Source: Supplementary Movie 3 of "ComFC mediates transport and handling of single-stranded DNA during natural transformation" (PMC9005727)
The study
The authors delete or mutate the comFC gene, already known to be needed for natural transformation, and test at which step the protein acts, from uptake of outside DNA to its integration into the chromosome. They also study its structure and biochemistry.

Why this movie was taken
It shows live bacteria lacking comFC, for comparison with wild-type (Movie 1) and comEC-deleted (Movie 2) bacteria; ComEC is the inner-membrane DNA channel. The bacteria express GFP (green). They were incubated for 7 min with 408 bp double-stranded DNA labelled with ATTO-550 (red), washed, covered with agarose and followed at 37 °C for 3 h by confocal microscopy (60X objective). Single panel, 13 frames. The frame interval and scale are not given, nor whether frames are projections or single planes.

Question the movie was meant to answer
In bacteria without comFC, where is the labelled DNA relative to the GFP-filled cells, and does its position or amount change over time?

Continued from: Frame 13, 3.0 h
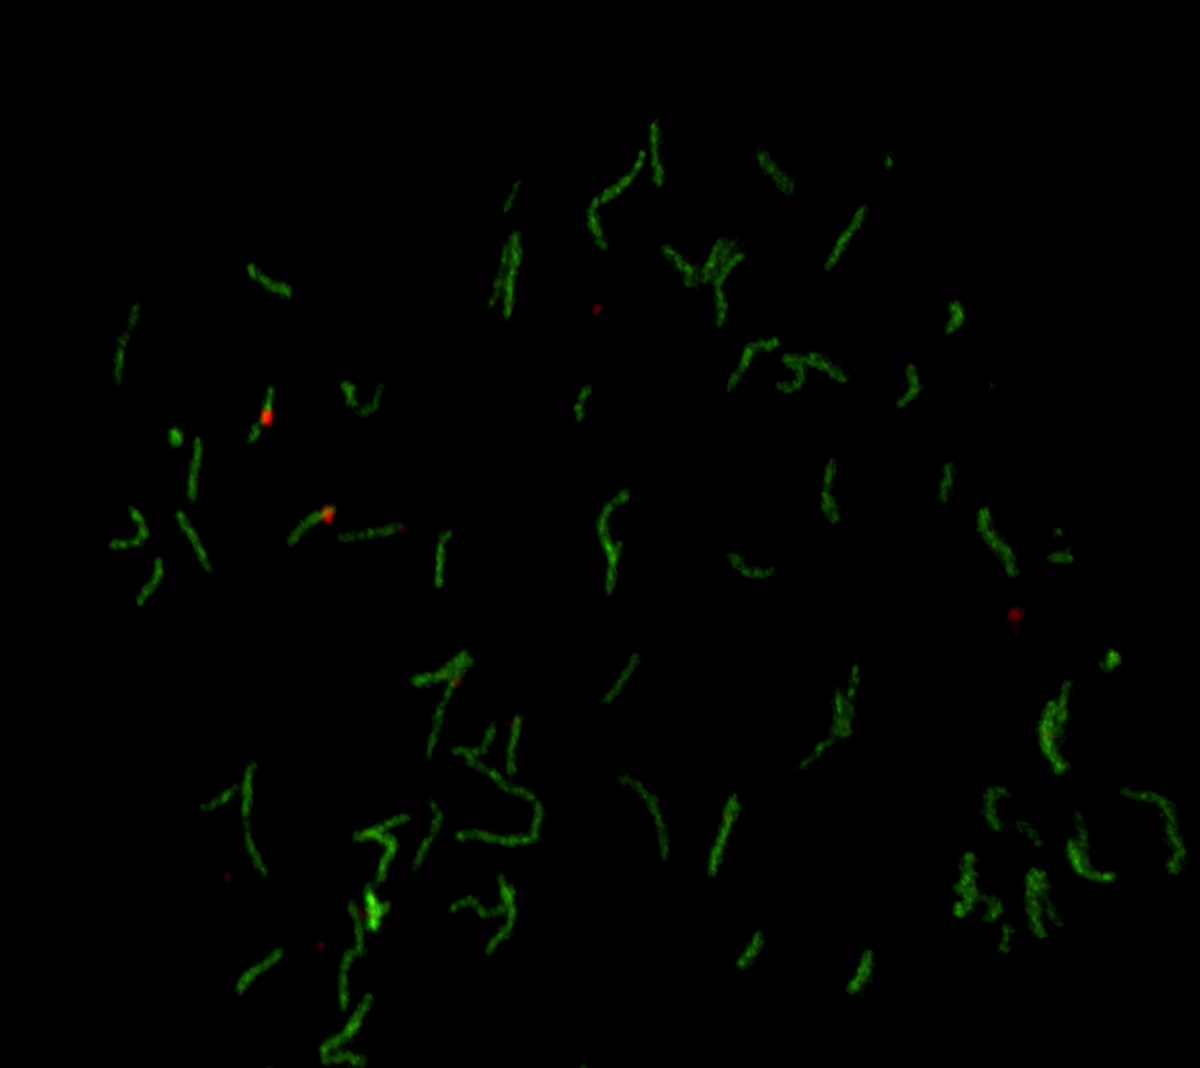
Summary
*Helicobacter pylori* first draws double-stranded DNA into its periplasm, then passes a single strand through ComEC into the cytoplasm for recombination, as other work shows. These bacteria lack ComFC. At 0.0 h, after the 7 min pulse, a minority of rods carry ATTO-550 DNA as compact foci, so binding or uptake still occurs. The two strongest foci, one projecting from a rod's pole beyond the GFP and one overlapping a short rod, stay compact and bright through 3.0 h, though both dim. The second lies nearer one flank by 0.5 h and stays there.

Weak foci are less durable. Several visible at 0.0 h, including one inside a small rod and one beside a curved cell, are absent or nearly so by 1.0 to 1.5 h. A flank focus beside the polar-focus cell fades gradually and is nearly gone by 2.0 h; a new spot appears at that rod's tip at 2.2 h. Distinct cell-associated foci fall from about 14 to 5, although focus drift, tilt and bleaching could contribute. No cell shows DNA spreading through its cytoplasm. Rods lengthen only about 15% in 3 h, so dilution by growth is small.

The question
Labelled DNA lies mainly at poles and flanks, partly outside the GFP or overlapping its edge, with some in cell-free deposits. The two main foci keep nearly the same position. The polar one loses about 40% of its signal and the other at least a quarter (its centre is saturated), mostly in the first 1.5 h; GFP per cell falls about 30%. About 60 to 65% of the cell-associated dye overlaps GFP at both start and end, so there is no net movement inward.

The movie answers the question partly. In the paper's wild-type movie this overlap rises from about 77% to 86%; in the comEC movie, with only two or three foci, it falls. In the same kind of assay, internalised DNA increased with time in wild type and stayed periplasmic without ComEC (PMC6877725), so the comFC pattern suits DNA stalled before inner-membrane transport. Later work also places ComFC with ComEC at this step (PMC13395361). Overlap cannot separate periplasm from cytoplasm, however, weak import could escape detection, and one field per strain is little evidence. These cells also grow much less than the wild type in its movie, where rods lengthen about 75%, so low activity in this field could contribute.

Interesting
1. Only a minority of cells carry DNA, and two hold far more than the rest. Competence may vary between cells, or a few may have captured aggregates. The uneven loading is clear; its cause is uncertain. A tagged ComB or ComH protein imaged with the DNA, plus DNase treatment to remove surface DNA, would test this.

2. The large cell-free deposit has lost almost half its signal by 0.5 h and about 90% by 3.0 h, while the two strong cell foci lose far less. Periplasmic binding, perhaps by ComH, might protect DNA, but a small cell-free spot loses only about half, so focus, detachment or bleaching is just as plausible. Cell-free signal also fades more than cell signal in the wild-type movie, so this does not depend on losing ComFC. Confidence is low. Z-stacks with bleaching controls and comH mutants could decide.

3. One small, dim rod becomes a compact, brighter round body by 2.0 h, while most cells dim and hardly lengthen. It might be turning coccoid, a known stress response in this species, or tipping upright. A short rod in the wild-type movie also becomes compact, so the change need not come from losing ComFC. The shape change is clear, the meaning uncertain. Membrane and viability dyes in z-stacks, with controlled oxygen and comFC-positive cells, would test this.

